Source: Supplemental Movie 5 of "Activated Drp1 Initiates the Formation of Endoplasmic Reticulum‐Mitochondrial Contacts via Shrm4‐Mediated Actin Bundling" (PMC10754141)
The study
The authors examine what Drp1 does in cells and organs deprived of blood or oxygen. In one part they test organ and heart-cell function in Sprague-Dawley rats: normal, ischaemic (about half the blood volume withdrawn), or ischaemic and infused with the Drp1 inhibitor Mdivi.

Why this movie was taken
It is the normal-rat recording in a set of three (normal, ischaemic, ischaemic plus Mdivi). It shows an acutely isolated myocardial cell, filmed to record contractility; sarcomere lengths were calculated from the video. The upper panel is a greyscale transmitted-light view of the cell with a magenta box. The lower panel has black, blue and red traces and green vertical lines, which the paper does not explain; they are probably the software's sarcomere-length analysis of the boxed area (black a striation intensity profile, red its frequency spectrum). No fluorescent marker is described. Frame interval, scale and any electrical pacing are not stated.

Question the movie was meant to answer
How does a heart muscle cell from a normal rat move and change its sarcomere spacing over the recording?

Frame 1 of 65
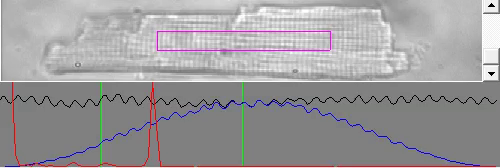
This is a single ventricular-type heart muscle cell from a normal rat, cut free from its neighbours, so any shortening will come from its own contractile machinery working against little load. Its myofibrils run lengthwise as chains of sarcomeres, whose alternating dense and less dense bands refract light differently and give the unlabelled cell its cross-striations. The faint lengthwise streaks are probably myofibril bundles with rows of mitochondria between them, which supply the ATP. The step-like ends and sides fit places where intercalated discs once joined it to other cells.

In heart muscle generally, an action potential opens L-type calcium channels, the entering calcium triggers release from the sarcoplasmic reticulum, and calcium on troponin lets myosin pull on actin. SERCA and sodium-calcium exchange then remove the calcium and the sarcomeres re-lengthen. The recording tests how far and how evenly this cycle changes sarcomere spacing, as the baseline for the ischaemic cells.

The cell looks intact: it is rod-shaped, without the rounding of hypercontracture, and its striations are regular. The single sharp peak in what is probably the frequency spectrum suggests nearly uniform sarcomeres in the boxed region. It is probably relaxed, but one frame cannot establish that.

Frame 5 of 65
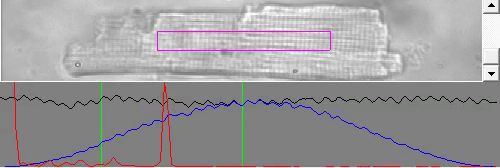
The cell has begun a twitch. It stayed still through frame 4, which supports the earlier reading that it was relaxed, then shortened by roughly 6–7% of its length within one frame interval. Its sarcomeres closed up with it: the striations in the boxed region crowd together and the probable spectral peak shifts to a higher frequency, by about 8% if that axis starts at zero. The peak stays single and narrow, so sarcomeres along the box are shortening nearly together. That suggests nearly synchronous calcium release along the cell, set off by an action potential, rather than a slow calcium wave, though calcium is not imaged.

One end moves inward much more than the other, probably because the cell sticks to the dish nearer the quieter end. The striations also lose contrast, perhaps because the I-bands narrow as the filaments overlap more, although motion blur or a focus change as the cell thickens could contribute.

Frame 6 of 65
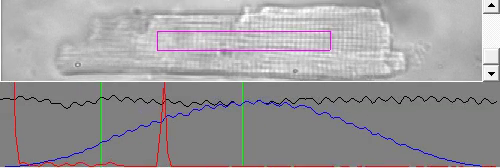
The cell has passed its peak and is already relaxing. Both ends move outward, the far-travelling end again most, and the cell regains about 3% of its length, roughly half of what it lost. With so few frames per twitch, the true peak may have fallen between frames, so the shortening seen at frame 5 could be an underestimate.

In heart cells generally, SERCA and sodium-calcium exchange lower calcium, troponin releases it, and cross-bridges detach. No neighbour or blood pressure stretches this isolated cell, so the re-lengthening force probably comes from within, from titin and other elastic elements compressed during shortening.

The boxed sarcomeres re-lengthen together with the ends: their striations in the cell image spread by about 4%, nearly half of the spacing they lost. The probable spectral peak moves by only about 1%, so the trace probably reports a slightly earlier moment than the cell image. The peak remains single and narrow, so there is no sign of sarcomeres relaxing out of step there.

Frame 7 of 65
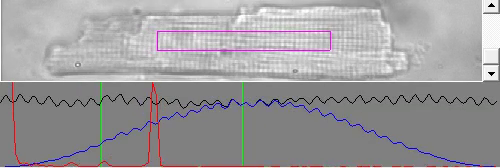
The cell has almost finished relaxing. The far-travelling end moves outward again while the other barely shifts, and the cell gains roughly another 3–4% of its length, close to what the twitch took away. The boxed sarcomeres share this: their striations spread by another 4% or so in the cell image, to within about 1% of resting spacing. The probable spectral peak drops by more, about 7% in frequency, because it had hardly moved at frame 6 and is now probably catching up.

Most cross-bridges have probably detached as calcium was cleared, letting titin and other elastic elements restore spacing. Re-lengthening spread over two intervals, against one for shortening, fits calcium removal and detachment being slower than activation, though the sampling is coarse.

Striations are clear again, and the profile's ripples are taller and wider apart. Wider I-bands could contribute, but less motion blur or restored focus could too. The peak has a slight shoulder, perhaps a small spread in sarcomere length.

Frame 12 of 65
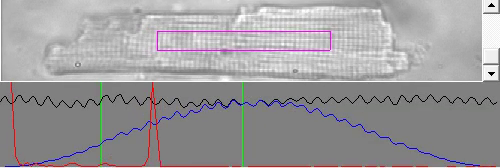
The cell completes its relaxation and then rests, in the equivalent of diastole. The last step is small and early: by frame 8 the shoulder on the probable spectral peak has gone, leaving one narrow peak, and from then to frame 12 the peak, the striation profile and the cell ends hold almost still. The shoulder at frame 7 was therefore probably the tail of re-lengthening, with some sarcomeres not quite back to rest, rather than a lasting unevenness.

Holding a steady length suggests that cytosolic calcium has fallen low enough for tropomyosin to block most myosin-binding sites on actin, with titin and other elastic elements setting the resting spacing. No local band of crowded striations travels along the cell, so there is no visible sign of a spontaneous calcium wave, which in overloaded heart cells can arise between beats. The pause separates the twitch from any next one, but whether beats are paced remains unknown.

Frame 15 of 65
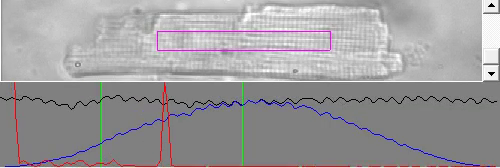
The cell fires a second twitch after its rest. The sarcomeres hold still through frame 14, then the cell shortens by about 7% within one interval and the probable spectral peak shifts up by about 8% in frequency, much as at frame 5. The peak stays single and narrow, again fitting nearly synchronous activation. This similar shortening suggests that the sarcoplasmic reticulum had refilled with releasable calcium during the pause, although calcium is not imaged.

The same end travels farthest, and landmarks along the cell move progressively less toward the quieter end, which moves inward from the other side. Between them lies a nearly still point about four-fifths of the way along the cell. That even gradient fits sarcomeres shortening by a similar fraction throughout, with their small movements adding up away from an attachment point, rather than one end contracting harder. The striations lose contrast again, so the loss accompanies contraction rather than random focus drift.

The two onsets are ten frames apart. Pacing would explain this, but one interval cannot exclude spontaneous beats.

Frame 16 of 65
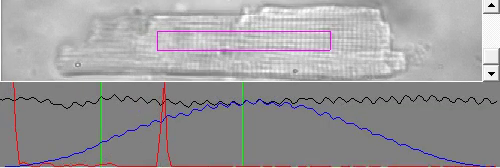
The cell is relaxing from its second twitch, repeating the sequence of the first. Both ends move outward, the far-travelling end most, and the cell regains about 3% of its length, again roughly half of what it lost. A small particle by that end stays in place while the cell slides past it, so this is real re-lengthening rather than stage drift.

The boxed sarcomeres keep pace with the ends: their striations in the cell image spread by about 4%, as at frame 6. Only the trace trails, with the probable spectral peak barely shifting toward lower frequency and the profile's ripples keeping nearly the same spacing. A short trace delay explains this, and it would hardly show at the onset frames if the cell is nearly still there, close to peak shortening. The peak is still single, so sarcomeres there stay well matched.

Similar recovery at the same stage of both beats suggests that calcium removal and cross-bridge detachment proceed at a similar pace each time, although sampling is coarse.

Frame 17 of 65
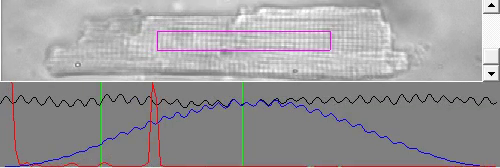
The cell has nearly finished relaxing from its second twitch, retracing the first. The far-travelling end slides outward again while the other barely shifts, adding roughly another 3–4% of cell length. The notch and step along its upper edge move as though the cell is lengthening by a few percent throughout, and the boxed striations spread by about 4%, so sarcomeres in the box relax in step with the rest.

The probable spectral peak drops by about 7% in frequency. That exceeds both the cell's gain in length and the spread of the boxed striations, so the trace is probably catching up with movement it missed at frame 16.

A small shoulder has returned on the peak's higher-frequency side, as at frame 7, fitting some sarcomeres still slightly short late in relaxation. The striations sharpen again too. The repeat suggests that calcium clearance, cross-bridge detachment and elastic recoil, probably from titin, follow a similar course in both beats, with no sign of slowing.

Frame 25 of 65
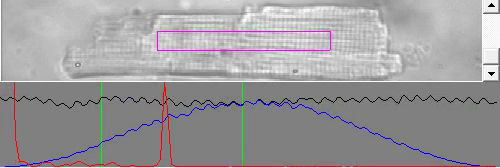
The cell rests and then fires a third twitch, ten frames after the second, just as the second followed the first. Two equal intervals make electrical pacing more likely, since unpaced adult rat ventricular cells are generally quiet (PMC9665944), though regular spontaneous beating remains possible.

The shoulder on the probable spectral peak fades by frame 19, and the sarcomeres then hold their resting spacing. At frame 25 the cell is about 7% shorter and the peak about 8% higher in frequency, still single. This near match to earlier beats suggests that calcium release and reloading are steady from beat to beat.

At frame 24 the striations smear lengthwise, most toward the far-travelling end, and the cell is already about 1% shorter while the traces still read as resting. Contraction had started, which was not yet so at frames 4 and 14, and the trace lags it. Motion blur explains that smearing, but at frame 25 striations also fade near the quieter end, where the cell hardly moves. That part of the loss probably belongs to contraction itself, through narrower I-bands or thickening of the cell.

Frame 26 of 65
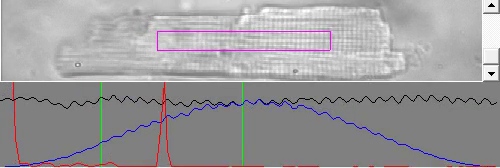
The cell is relaxing from its third twitch, at the same stage as frames 6 and 16. Its ends move apart and it regains about 3% of its length, roughly half of what it lost. The far-travelling end slides outward past the stationary particle, while features farther along the cell move less, fitting re-lengthening shared by sarcomeres along its length. Probably calcium is falling, cross-bridges are detaching, and compressed elastic elements such as titin are pushing the filaments back.

The striations are smeared into lengthwise streaks toward the fast-moving end but stay crisp near the quieter one. That is the pattern motion blur would give, so the faded bands here need not mean disordered sarcomeres. The probable spectral peak barely shifts, and the profile keeps clear ripples much like those at frame 25. The boxed striations have meanwhile spread by about 4%, so the trace is again reporting a slightly earlier moment.

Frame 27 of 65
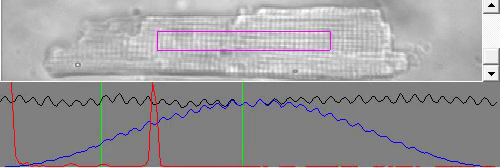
The cell has almost completed its third relaxation, matching the stage reached at frames 7 and 17. The far-travelling end slides outward past the stationary particle while the quieter end barely shifts, and the cell gains roughly another 3–4% of its length. Probably few cross-bridges remain attached, and elastic recoil is restoring the last of the resting spacing.

The probable spectral peak falls by about 7% in frequency, more than the cell lengthened over this interval. As in the earlier beats, that mismatch fits a trace catching up with movement already under way better than boxed sarcomeres suddenly re-lengthening. A slight higher-frequency shoulder is back, so a few sarcomeres may still be short, or the trace may be mixing moments.

Crisp striations return even toward the fast-moving end as the cell slows, supporting motion blur as the main cause of their fading at frame 26. The myofibrils have kept their order through three beats, with no visible slowing of relaxation at this coarse sampling.

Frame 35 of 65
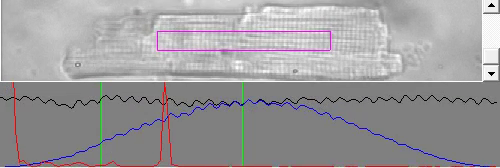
The cell rests and then fires a fourth twitch, ten frames after the third. Three equal intervals strengthen the case for electrical pacing, though no stimulus is visible. Between beats the ends and sarcomere spacing stay steady, so calcium probably remains low in diastole, with no visible contraction wave.

By frame 35 the cell is about 6–7% shorter and the probable spectral peak about 8% higher in frequency, still single. This repeat suggests that the sarcoplasmic reticulum reloads enough to support a similar contraction each time, and that its sarcomeres are still recruited nearly together.

As at frame 24, striations smear just before the large shortening, most toward the far-travelling end, while the traces still read as resting. Contraction was probably starting then, which again supports a trace delay. Shortening may therefore span parts of two intervals, so the comparison at frame 7 with slower relaxation is less secure than I implied.

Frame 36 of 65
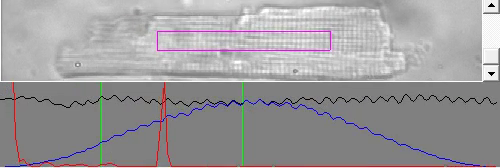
The cell is relaxing from its fourth twitch, at the stage reached at frames 6, 16 and 26. Both ends move outward, the far-travelling end most, sliding past the stationary particle, and the cell regains about 3% of its length, roughly half of what it lost. Calcium is probably being cleared and cross-bridges detaching while titin and other compressed elastic elements push the filaments back.

The camera has now caught the same partial recovery one frame after each large shortening. Beats that varied noticeably in interval or relaxation speed would drift out of step with the frames, so both are probably very regular, which favours pacing and shows no sign of relaxation weakening. The match is not perfect: the first movement was already under way at frames 24 and 34 but not at frames 4 and 14, so onset has shifted against the frames by less than one interval, perhaps from uneven frame timing.

The probable spectral peak stays single and barely moves, again fitting a trace that lags the cell. Striations smear near the fast-moving end but remain clearer toward the quieter one, as expected from motion blur rather than myofibril disorder.

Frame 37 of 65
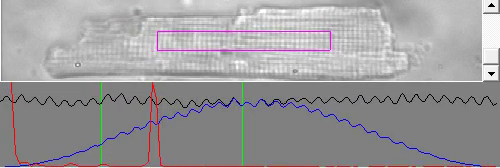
The cell has almost completed its fourth relaxation, as at frames 7, 17 and 27. The far-travelling end slides outward past the stationary particle while the quieter end shifts only slightly, and the cell regains roughly another 3–4% of its length. Calcium has probably fallen far enough that few cross-bridges remain attached, leaving titin and other elastic elements to restore the last of the resting spacing.

The probable spectral peak drops by about 7% in frequency, again more than the cell lengthened, as expected if the trace is catching up. Its higher-frequency shoulder has now appeared at this stage of all four beats, so it belongs to late relaxation rather than to chance noise: either some sarcomeres finish slightly later, or the analysis mixes moments while spacing changes.

Striations are crisp again along the cell and the profile's ripples are taller, so the myofibrils keep their order, with no visible sign of relaxation slowing or becoming incomplete across beats.

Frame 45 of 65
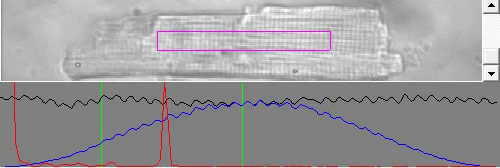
The cell rests and then fires a fifth twitch, again ten frames after the last, so four equal intervals now point to pacing, still without a visible stimulus. The shoulder on the probable spectral peak is gone by frame 38, and the sarcomeres hold their resting spacing until striations smear toward the far-travelling end at frame 44, probably as contraction begins. By frame 45 the cell is about 6–7% shorter and the peak about 8% higher in frequency, still single.

Shortening has neither grown nor faded noticeably over five beats, so the cell seems to be at a steady state. In heart cells generally, that requires calcium entering through L-type channels to be matched by sodium-calcium exchange, and calcium released from the sarcoplasmic reticulum to be matched by SERCA uptake. The steady resting length also suggests that calcium is not accumulating between beats and that ATP supply is keeping pace, although neither is measured.

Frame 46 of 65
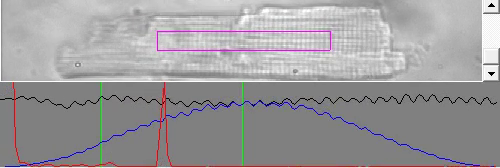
The cell is relaxing from its fifth twitch, at the stage seen at frames 6, 16, 26 and 36. Its ends move apart, the far-travelling end most as it slides past the stationary particle, and the cell regains about 3% of its length, roughly half of what it lost. Calcium is probably being cleared and cross-bridges detaching, with titin and other compressed elastic elements supplying the push.

The fast-moving end had a crisp margin and faint but visible striations at frame 45, whereas now its margin is soft and its bands are smeared into lengthwise streaks. This suggests the end was nearly still at frame 45, close to peak shortening, so my concern at frame 6 that the true peak was missed now carries less weight.

The probable spectral peak stays single and hardly moves, as in earlier beats, again fitting a lagging trace. This fifth repeat shows no visible slowing of relaxation.

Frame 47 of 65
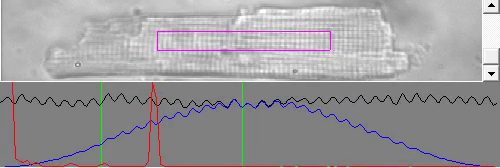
The cell has almost completed its fifth relaxation, as at frames 7, 17, 27 and 37. The far-travelling end slides outward past the stationary particle while the quieter end barely shifts, and the cell regains roughly another 3–4% of its length. Probably little calcium remains on troponin and few cross-bridges are attached, so titin and other elastic elements are restoring the last of the resting spacing. Crisp striations return along the cell as it slows, so five beats have left its myofibrils visibly in order.

The probable spectral peak drops by about 7% in frequency, again as if catching up, and its higher-frequency shoulder is back. At frame 37 I offered only uneven sarcomeres or mixed moments as causes, but evenly spaced sarcomeres whose frequency falls between two coarse steps of the spectrum could also produce it. The shoulder is therefore weak evidence for sarcomeres relaxing out of step.

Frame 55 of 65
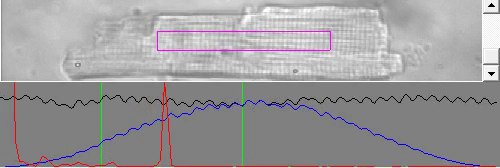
The cell rests and then fires a sixth twitch, ten frames after the fifth, so the regular rhythm that suggests pacing continues. The shoulder on the probable spectral peak is gone by frame 48, and the sarcomeres hold their resting spacing before contraction. By frame 55 the cell is about 6–7% shorter and the peak about 8% higher in frequency. An 8% rise means roughly 7% shorter sarcomeres, so filament sliding accounts for nearly all of the cell's shortening, with little sign of compliant or non-contracting regions.

At frame 54 the striations near one end of the box are blurred away while the profile keeps tall, resting ripples. Because both describe the same sarcomeres, this strengthens the case for a trace delay.

A small low-frequency bump accompanies the shortening, but its spacing is far too wide for sarcomeres, so it probably reflects uneven brightness. Similar amplitude across six beats suggests that calcium release and reuptake remain balanced, though neither is measured.

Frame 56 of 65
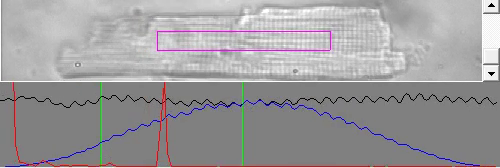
The cell is relaxing from its sixth twitch, at the stage seen at frame 46 and in the earlier beats. Its ends move apart and it regains about 3% of its length, roughly half of what it lost. The far-travelling end slides outward past the stationary particle, and the step along the upper edge follows it by a smaller distance, so sarcomeres along the cell are probably sharing the re-lengthening as calcium falls, cross-bridges detach and compressed titin recoils.

Myofibrils near the fast-moving end smear into lengthwise streaks while striations stay crisp toward the quieter end, again the pattern of motion blur rather than disorder.

The probable spectral peak stays single and barely moves, but the small low-frequency bump shrinks and the profile changes slightly. The trace is therefore still updating, which fits a short delay better than a frozen display. Six beats now show no visible weakening of relaxation, suggesting that calcium removal is keeping pace.

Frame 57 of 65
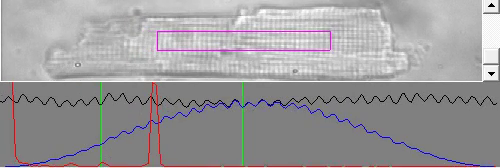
The cell has almost completed its sixth relaxation, reaching the stage seen at frame 47 and its earlier counterparts. The far-travelling end slides outward past the stationary particle, adding roughly another 3–4% of cell length, while the step along the upper edge follows by a smaller distance. Calcium is probably low enough that few cross-bridges remain attached, with titin and other elastic elements returning the filaments to their resting overlap.

The probable spectral peak falls by about 7% in frequency, and the profile's ripples independently spread by about 6%, so this change is not just coarse spectral steps. The boxed striations themselves spread by only about 4% in the cell image over the same interval, much like the cell, so the excess is the trace catching up.

The peak now has a nearly flat top rather than a clear shoulder, as if shared between two neighbouring frequency steps. This favours the sampling explanation from frame 47 over sarcomeres relaxing unevenly. Striations sharpen again, showing myofibrils still in order after six beats.

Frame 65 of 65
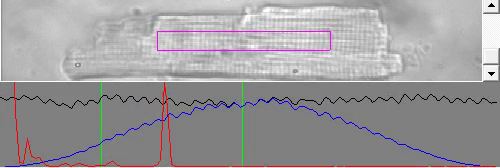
The cell rests and then fires a seventh twitch, ten frames after the sixth. The flat top on the probable spectral peak is gone by frame 58, and sarcomere spacing and the cell ends then hold steady. Striations smear toward the far-travelling end at frame 64, probably as myosin begins to pull. By frame 65 the cell is about 6–7% shorter and the peak about 8% higher in frequency, still single, so sarcomeres in the box remain well matched.

A low-frequency bump grows during the rest and is tallest at frame 65. It sits at a lower frequency than the one at frame 55, so it is a different feature, again far too wide for sarcomeres and probably a slow unevenness in brightness.

The recording ends before this relaxation. Across it, this normal cell shortens by a similar amount seven times at even intervals, probably paced, and relaxes fully six times. That suggests balanced calcium cycling and adequate ATP, though neither is measured, and gives the baseline for the ischaemic cells. Alone, it says nothing about Drp1.

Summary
This isolated heart muscle cell from a normal rat contracts through sarcomeres joined end to end along its myofibrils. In heart cells generally, an action potential triggers calcium release, myosin pulls actin inward, and calcium removal lets elastic elements such as titin restore length. Neither calcium nor force is measured here.

The cell rests through frame 4, then twitches seven times, with large shortening at frames 5, 15, 25, 35, 45, 55 and 65. Each twitch shortens it by about 7%. About half of that is regained one frame later, nearly all by the second frame (7, 17, 27, 37, 47, 57), and sarcomere spacing has nearly settled by the third. The cell then rests until the next twitch. Smeared striations and about 1% shortening at frames 24, 34, 44, 54 and 64 show contraction starting just before the large shortening; frames 4 and 14 do not, so onset shifts slightly against the frames. The ten-frame rhythm suggests pacing, though no stimulus is visible. The companion cells, ischaemic and ischaemic plus Mdivi, also twitch about every ten frames, which supports a shared external stimulus if all were filmed at the same rate. The recording ends before the seventh relaxation.

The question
The movie answers this partly. The movement is clear: the cell shortens by a similar amount seven times (frames 5 to 65, every tenth) and returns close to its resting length six times (by frames 8, 18, 28, 38, 48 and 58). Boxed sarcomeres shorten by about 7–8%, seen both in the striations of the cell image and in the roughly 8% rise of the probable spectral peak. They re-lengthen in step with the cell ends; the trace lags them slightly. That peak stays narrow, so their spacing remains fairly uniform.

Absolute sarcomere length, rate and velocity cannot be obtained without scale and frame interval. One normal cell cannot show an effect of ischaemia, Mdivi or Drp1. In the companion movies the boxed striations close up less, by about 1% in the ischaemic cell and 5% in the Mdivi cell, but that is one cell each and peaks may fall between frames.

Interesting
First, one end travels much farther than the other, with displacement falling evenly to a nearly still point about four-fifths along the cell, beyond which the quieter end moves inward (frames 15, 45). Probably the cell adheres near that point while its sarcomeres shorten similarly throughout. I am confident of the gradient, less of adhesion. Tracking striations along the whole cell, then repeating with it detached or held at both ends, would test this.

Second, the first recorded twitch matches the later ones, with no visible build-up or decline. Calcium release and reuptake may already be at steady state, perhaps because pacing began before filming. I am moderately confident. Calcium imaging from rest, at several pacing rates, with caffeine to measure stored calcium, would test it.

Third, no travelling contraction band appears between beats (for example frames 8–12). This suggests little spontaneous calcium release, but small or fast events could be missed, so confidence is low to moderate. Fast line-scan calcium imaging, including after pacing stops, would show whether sparks or waves occur.

